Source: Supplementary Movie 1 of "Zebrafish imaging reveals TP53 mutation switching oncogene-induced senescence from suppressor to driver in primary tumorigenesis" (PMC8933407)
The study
The authors use zebrafish larval skin as a model of human epithelium. They inject plasmid at the one-cell stage so that scattered skin cells express an oncogene among normal neighbours, and follow how these cells behave.

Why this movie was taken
It is part of the basic description of cells carrying the active oncogene RasG12V alone. It shows the head region of a live larva, 1 day postfertilisation, Tg(krt4p:gal4; UAS:EGFP). Red: mKO2, marking cells that also express RasG12V. Green: EGFP driven by the krt4 promoter, marking skin. Grey: apparently transmitted light. Left: wider view, scale bar 100 µm. Right: enlargement of the boxed area; its bar is unlabelled, probably also 100 µm. Stereomicroscope, one image every 5 min for about 2 h according to the methods; the number of distinct frames may suggest somewhat longer. A small clock at the top of the left panel starts at zero.

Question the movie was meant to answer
What, if anything, changes over time in the shape, size or position of a RasG12V cell relative to the surrounding skin?

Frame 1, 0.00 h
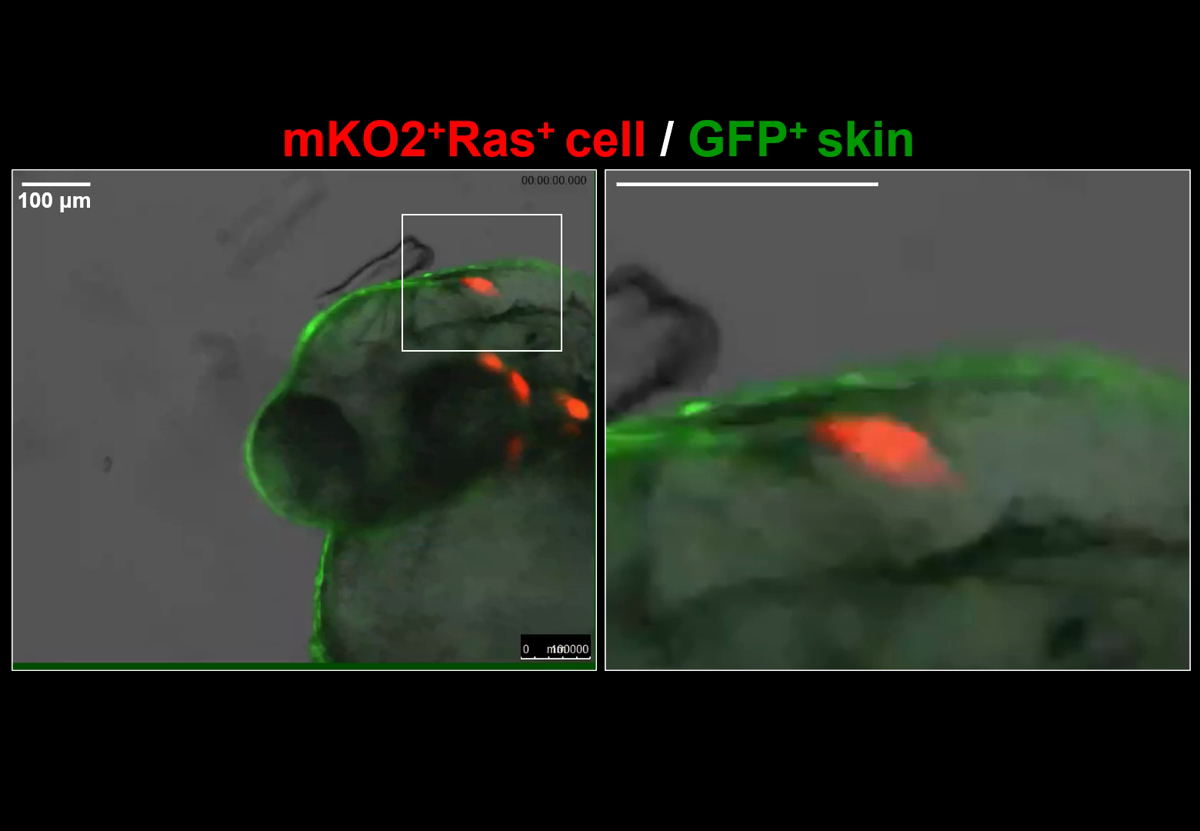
The larval epidermis is a living barrier covering the head and yolk. At one day it is known to be two cells thick: a flat, tightly joined outer periderm over basal keratinocytes. In some reporter lines the krt4 promoter is active only in the outer layer at this age (PMC3105106), in others in both layers (PMC6778804), so EGFP marks skin here without settling the layer. It outlines the head and yolk as a thin, continuous rim, brightest where the sheet is seen edge-on.

Scattered cells in this skin also carry RasG12V, a Ras held in its GTP-bound form that keeps growth and cytoskeletal signalling switched on. The mosaic resembles the first mutant cells arising in normal tissue. The experiment asks whether such a cell stays integrated, changes shape or leaves. In cultured epithelia, Ras-transformed cells surrounded by normal neighbours are extruded apically (PMC7080752).

At the start, the mKO2-positive cell on the dorsal head is stretched along the surface, roughly 50 µm long and 22 µm wide with tapered ends, which suits a spread, attached skin cell. Its top lies nearly 20 µm inside the outer EGFP contour and does not bulge from it, so there is no sign of extrusion yet. It is probably in the skin on the side of the head, but this view cannot resolve its depth or layer. A few other mKO2-positive cells lie lower on the head, most also elongated, well separated from this one.

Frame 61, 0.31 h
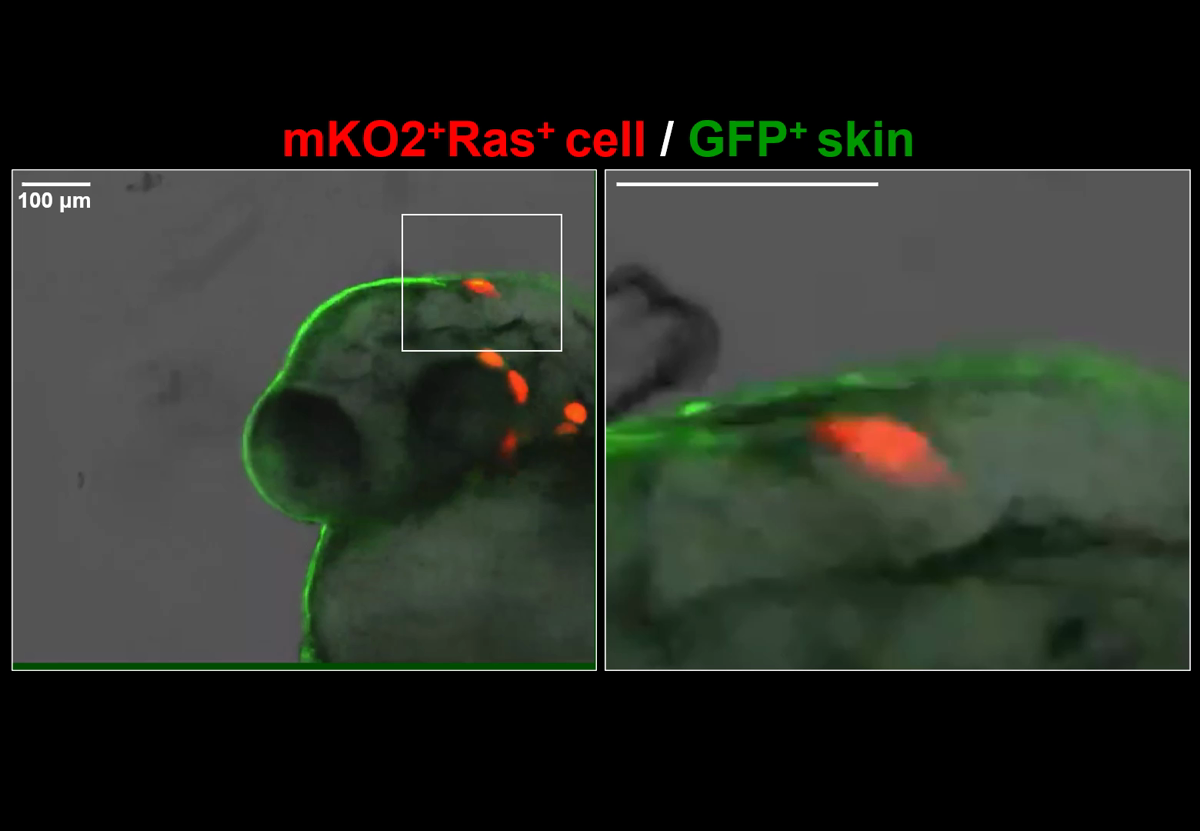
The RasG12V cell on the dorsal head stays in the skin and keeps its tapered, elongated shape, still about 50 µm long, so nothing in these first images shows rounding or expulsion. Ras was already active before filming began, so the cell can carry it for some time and remain spread. Its upper edge now lies about 10 µm inside the outer EGFP contour, half the earlier distance, but the head's dorsal contour came down toward the cell while the cell itself barely moved. The gap closes gradually from image to image as the head shifts, so a slight roll of the larva or a change of focus explains it better than migration. I read this from the wider view, because the enlargement has not updated since the start.

The mKO2-positive cell farthest toward the trunk changed more: it lost its tapered end early and is now compact, roughly 35 by 30 µm. Rounding could mean loosened adhesion and higher cortical tension, an early step in extrusion elsewhere, but here it coincides with the head's shift and may be only a new viewing angle.

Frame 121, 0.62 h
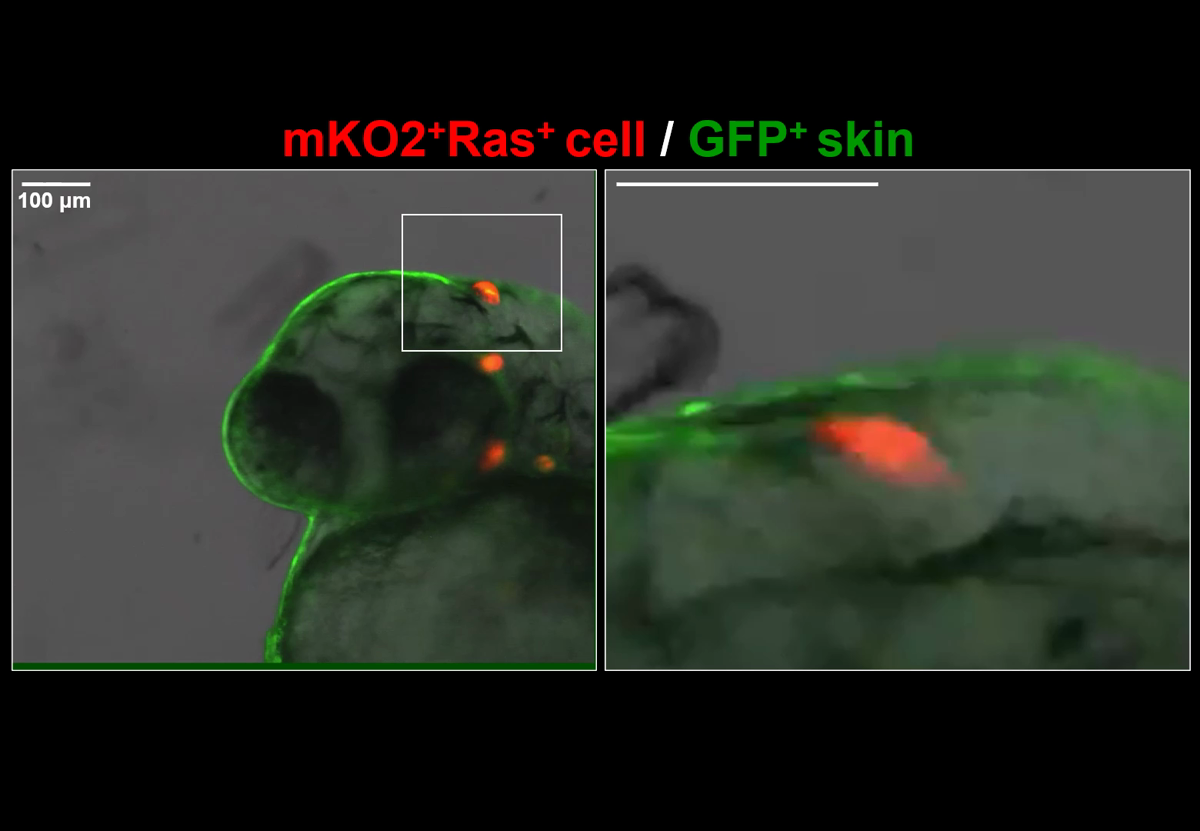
The dorsal RasG12V cell is drawing itself together, and two others have left the visible skin. The dorsal cell has withdrawn its tapered tips, shortening from roughly 50 to 45 µm while thickening slightly, and forms a compact dome. Its top has come to within about 5 µm of the outer EGFP contour, and EGFP signal crosses it, so it is near the surface but not clearly bulging. Ras-driven actomyosin contraction and weakened adhesion would probably produce this shape. In culture, RasV12 cells become round and contractile on contact with normal cells (PMC6548300).

The mKO2-positive cell behind the eye faded to a faint trace between two images as the head made its largest shift, when the elongated cell lower on the head also came more fully into view, so a change of view could explain the loss. The compact cell nearer the trunk vanished between 0.46 and 0.51 h, while the eyes and yolk were nearly still and its smaller neighbour remained, leaving only a dim mKO2 trace. Its earlier rounding was therefore more likely a real step toward loss than a viewing angle. Extrusion fits, but detachment itself was not caught, and lysis or sinking inward remains possible. The cell above the eye then rounded too, while the EGFP skin stayed continuous at this resolution.

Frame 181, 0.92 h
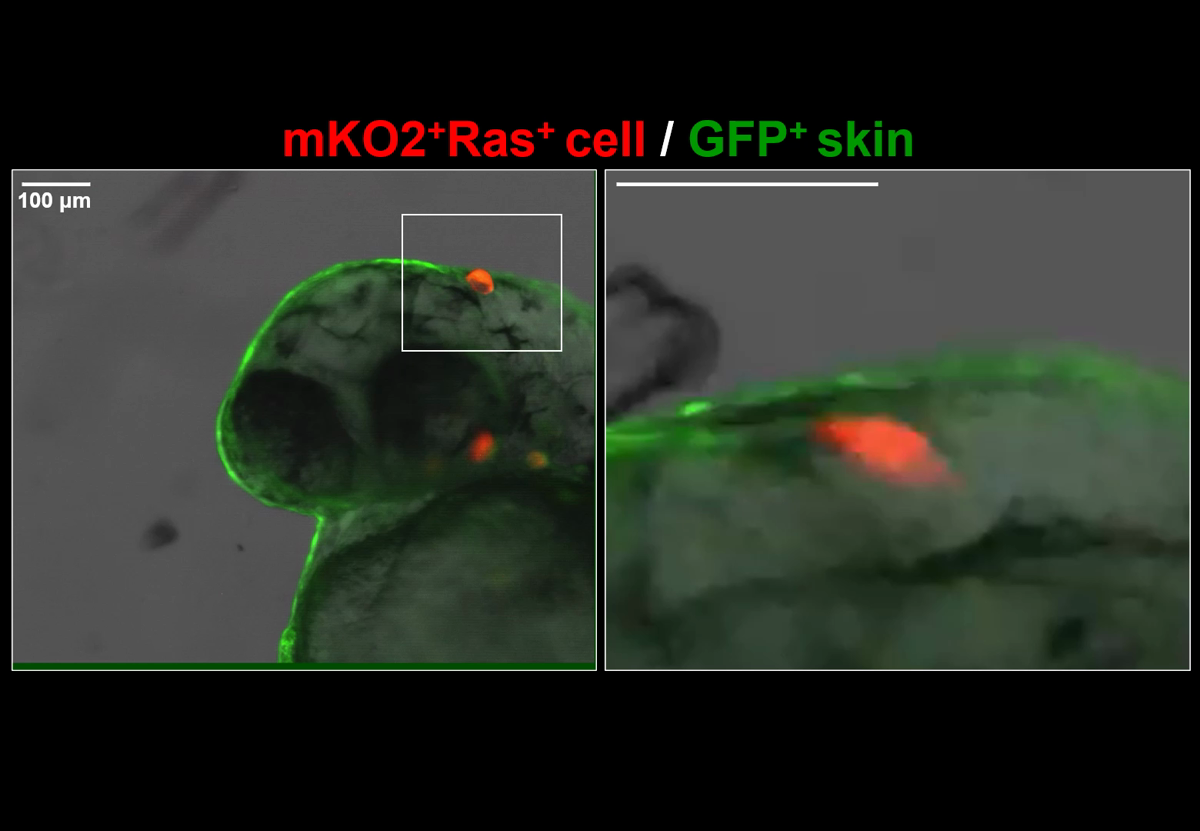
The dorsal RasG12V cell is thickening into a rounded cap and nearing the outer edge of the skin while keeping its hold. Seen in profile, its length changes little, from about 44 to 42 µm, while its short axis grows from about 26 to 30 µm, so it is gaining thickness rather than shrinking. Its top goes from about 5 µm inside the outer EGFP contour to roughly level with it. Contraction of the cell or pressure from its neighbours could do this, though the head moves between images and neither force is reported here. From about 0.70 h a dim hollow opens on its underside. It may be a lifting base, thinned cytoplasm, a vacuole or an overlapping pigment cell.

The cell above the eye, round at 0.62 h, was almost gone at 0.67 h, leaving only a faint mKO2 trace that then faded. The head shifted slightly, but the elongated cell below it stayed bright, so rounding followed by detachment is one good fit. Lysis, sinking inward or a change of focus remains possible.

That lower cell is still elongated and in place, so loss is not synchronous. The EGFP skin shows no gap at this resolution.

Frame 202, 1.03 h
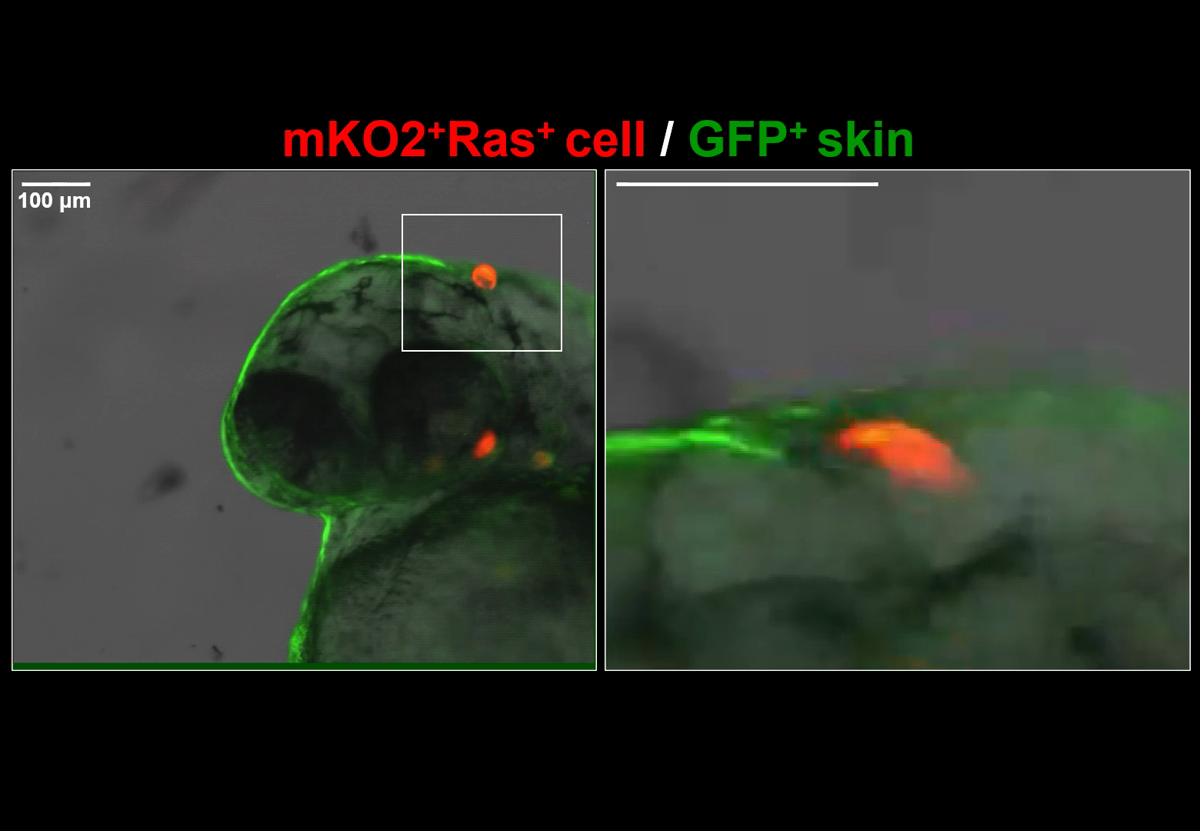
The dorsal RasG12V cell has rounded up without letting go of the skin. At 0.94 h the wider view changes from a cap to a nearly circular body, about 38 by 34 µm. The wider view then stands on that single image, so it cannot show whether the shape lasts. The cell's top is level with, or slightly past, the outer EGFP contour. It rises about 7 µm in this step, but the skin just ahead rises about 5 µm with it, so there is little real gain in height. High cortical tension with weakened attachment would probably give this shape, although a change of view may contribute. The dark hollow is now a small area almost ringed by mKO2, which suits an internal dark region or overlapping pigment better than an undercut base.

The enlargement finally updates, but its roughly 50 µm tapered cell and lowered skin contour match the first minutes of the wider view. It appears to lag, so the cell has not respread. There, EGFP overlaps the cell's upper edge, suggesting close contact with EGFP-positive skin or the cell's own krt4 activity.

The lower elongated cell and its small neighbour remain.

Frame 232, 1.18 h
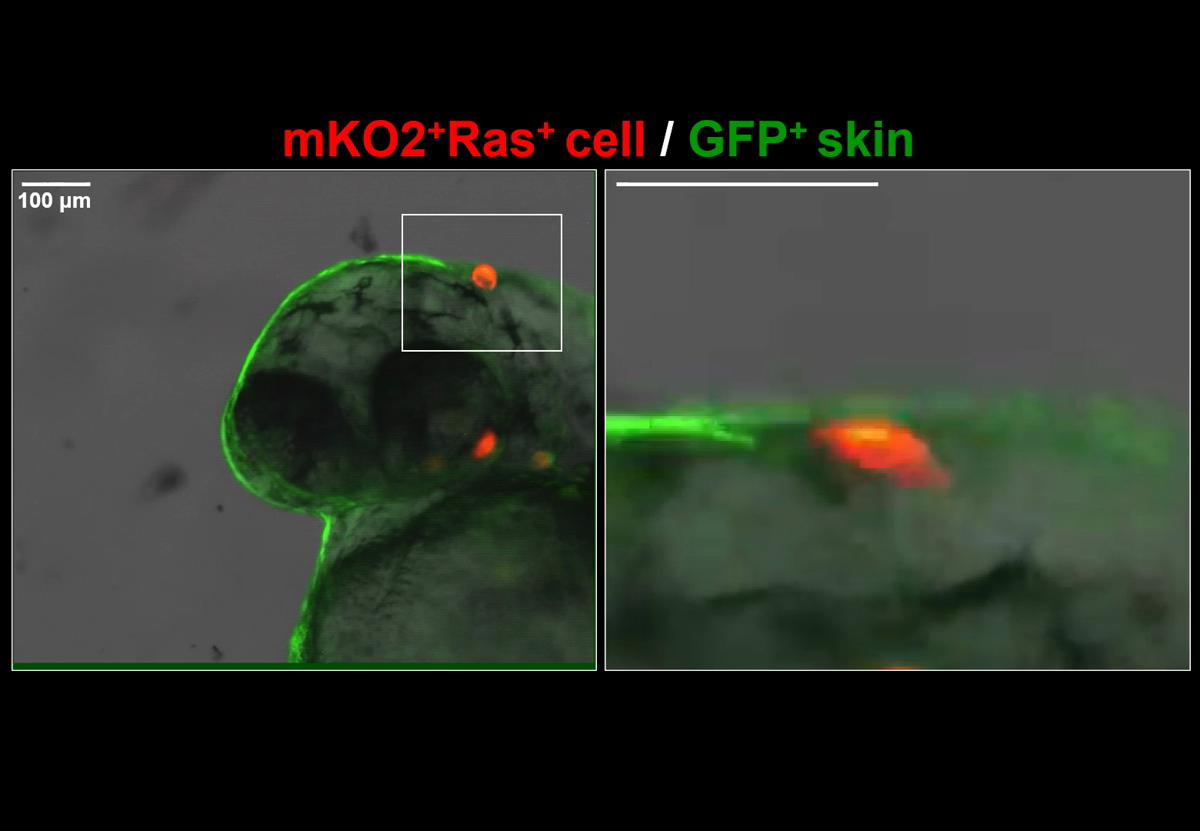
The RasG12V cell is seen here at its earlier, attached stage, because the enlargement is now replaying the first minutes at higher magnification while the wider view stands still. The cell keeps its tapered form, roughly 50 µm long, with one tail slanting inward, as the overlying skin contour comes down, so that the distance from the cell's top to the outer EGFP contour falls from about 18 to 10 µm. A second mKO2-positive cell enters at the lower edge during the same change, so a roll of the head or a change of view explains this better than the cell climbing.

A faint EGFP band still passes over the cell's top, which suggests that EGFP-positive skin covers it and that extrusion has not begun at this stage. A dark patch already lies beside and beneath its forward end, so pigment can sit against this cell while it is still spread and attached.

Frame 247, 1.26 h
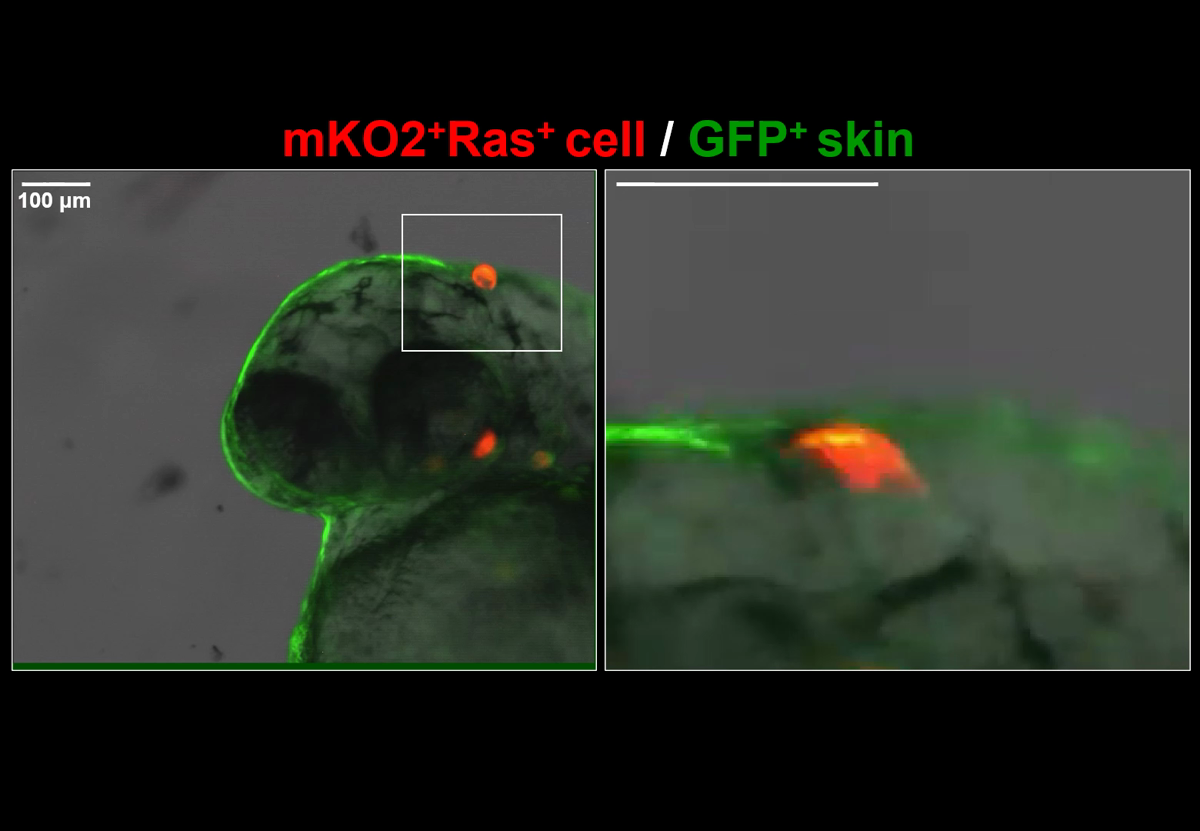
The RasG12V cell stays anchored in the skin while its body starts to thicken, an early attached stage that the enlargement is still replaying. Its overall span remains about 50 µm, but its upper face now arches and its inner side is broader and blunter, with thin tips left at both ends. Ras-driven cortical contraction could gather cytoplasm centrally like this before the tips let go. The change appears in a single step as the head shifts, however, so a new viewing angle could produce much of it.

The cell and the bright EGFP skin just ahead of it move together by about 10 µm, keeping their spacing, whereas deeper pigmented structures move roughly twice as far. This suggests a roll of the head, with the cell riding along in the epidermis. EGFP still overlaps its upper edge, and no part clearly projects beyond the skin. The wider view remains still, so the later rounded cell's fate is no clearer.

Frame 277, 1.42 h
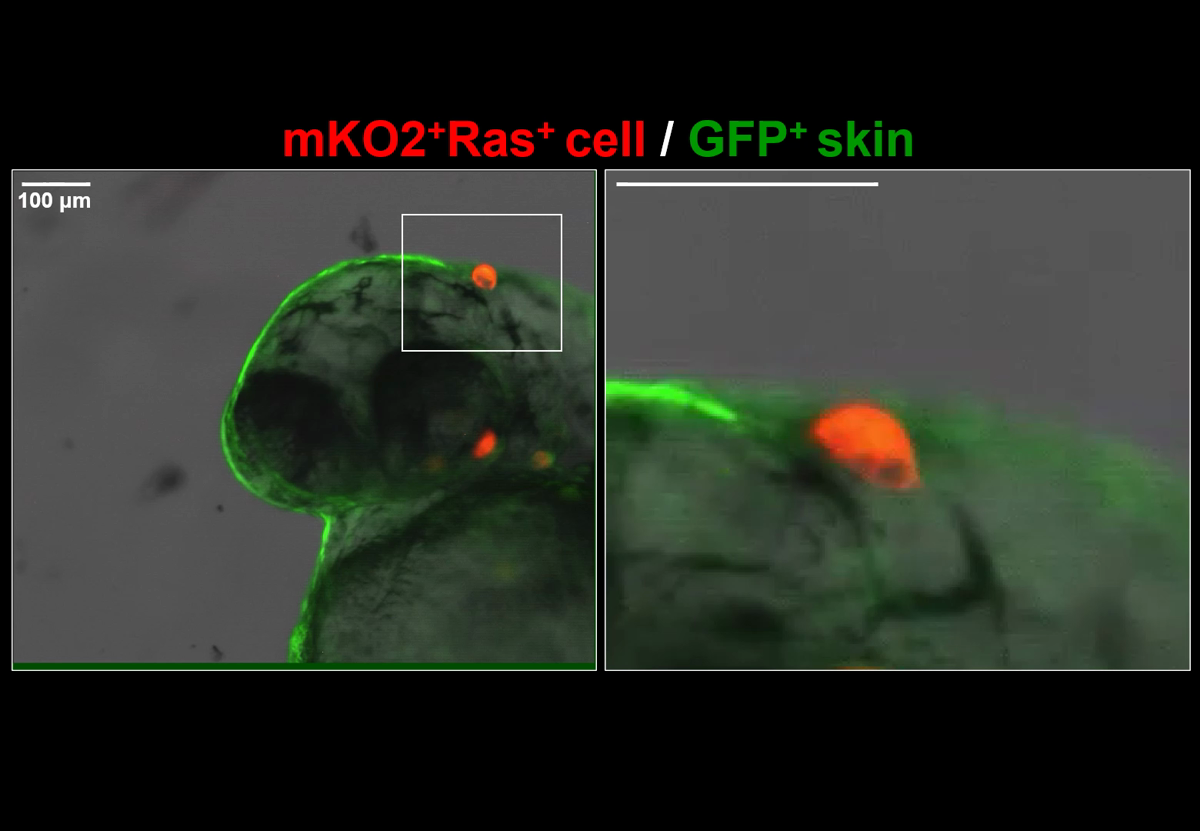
The RasG12V cell is pulling in its tapered ends and gathering into a dome while staying seated in the skin, now replayed in detail. First the forward tip disappears and the cell becomes a slanted oval; in the next image the inner tail shortens too, so its span falls only from about 51 to 48 µm while its short axis widens from about 24 to 28 µm. Ras-driven cortical contraction with loss of adhesion at the tips would probably do this, although the head shifts at both steps and a turned view may contribute.

The concentrated EGFP band over the upper edge fades as the tip withdraws. The skin may be thinning or parting there, or no longer be seen edge-on. The cell's top also comes closer to the local outer contour, from about 10 to 5 µm inside it, but it remains inside, so expulsion has not been shown.

A small dark spot appears inside the cell's inner end, while the forward dark patch stays outside, so the two need not be the same structure. A vacuole or other pigment could make the spot.

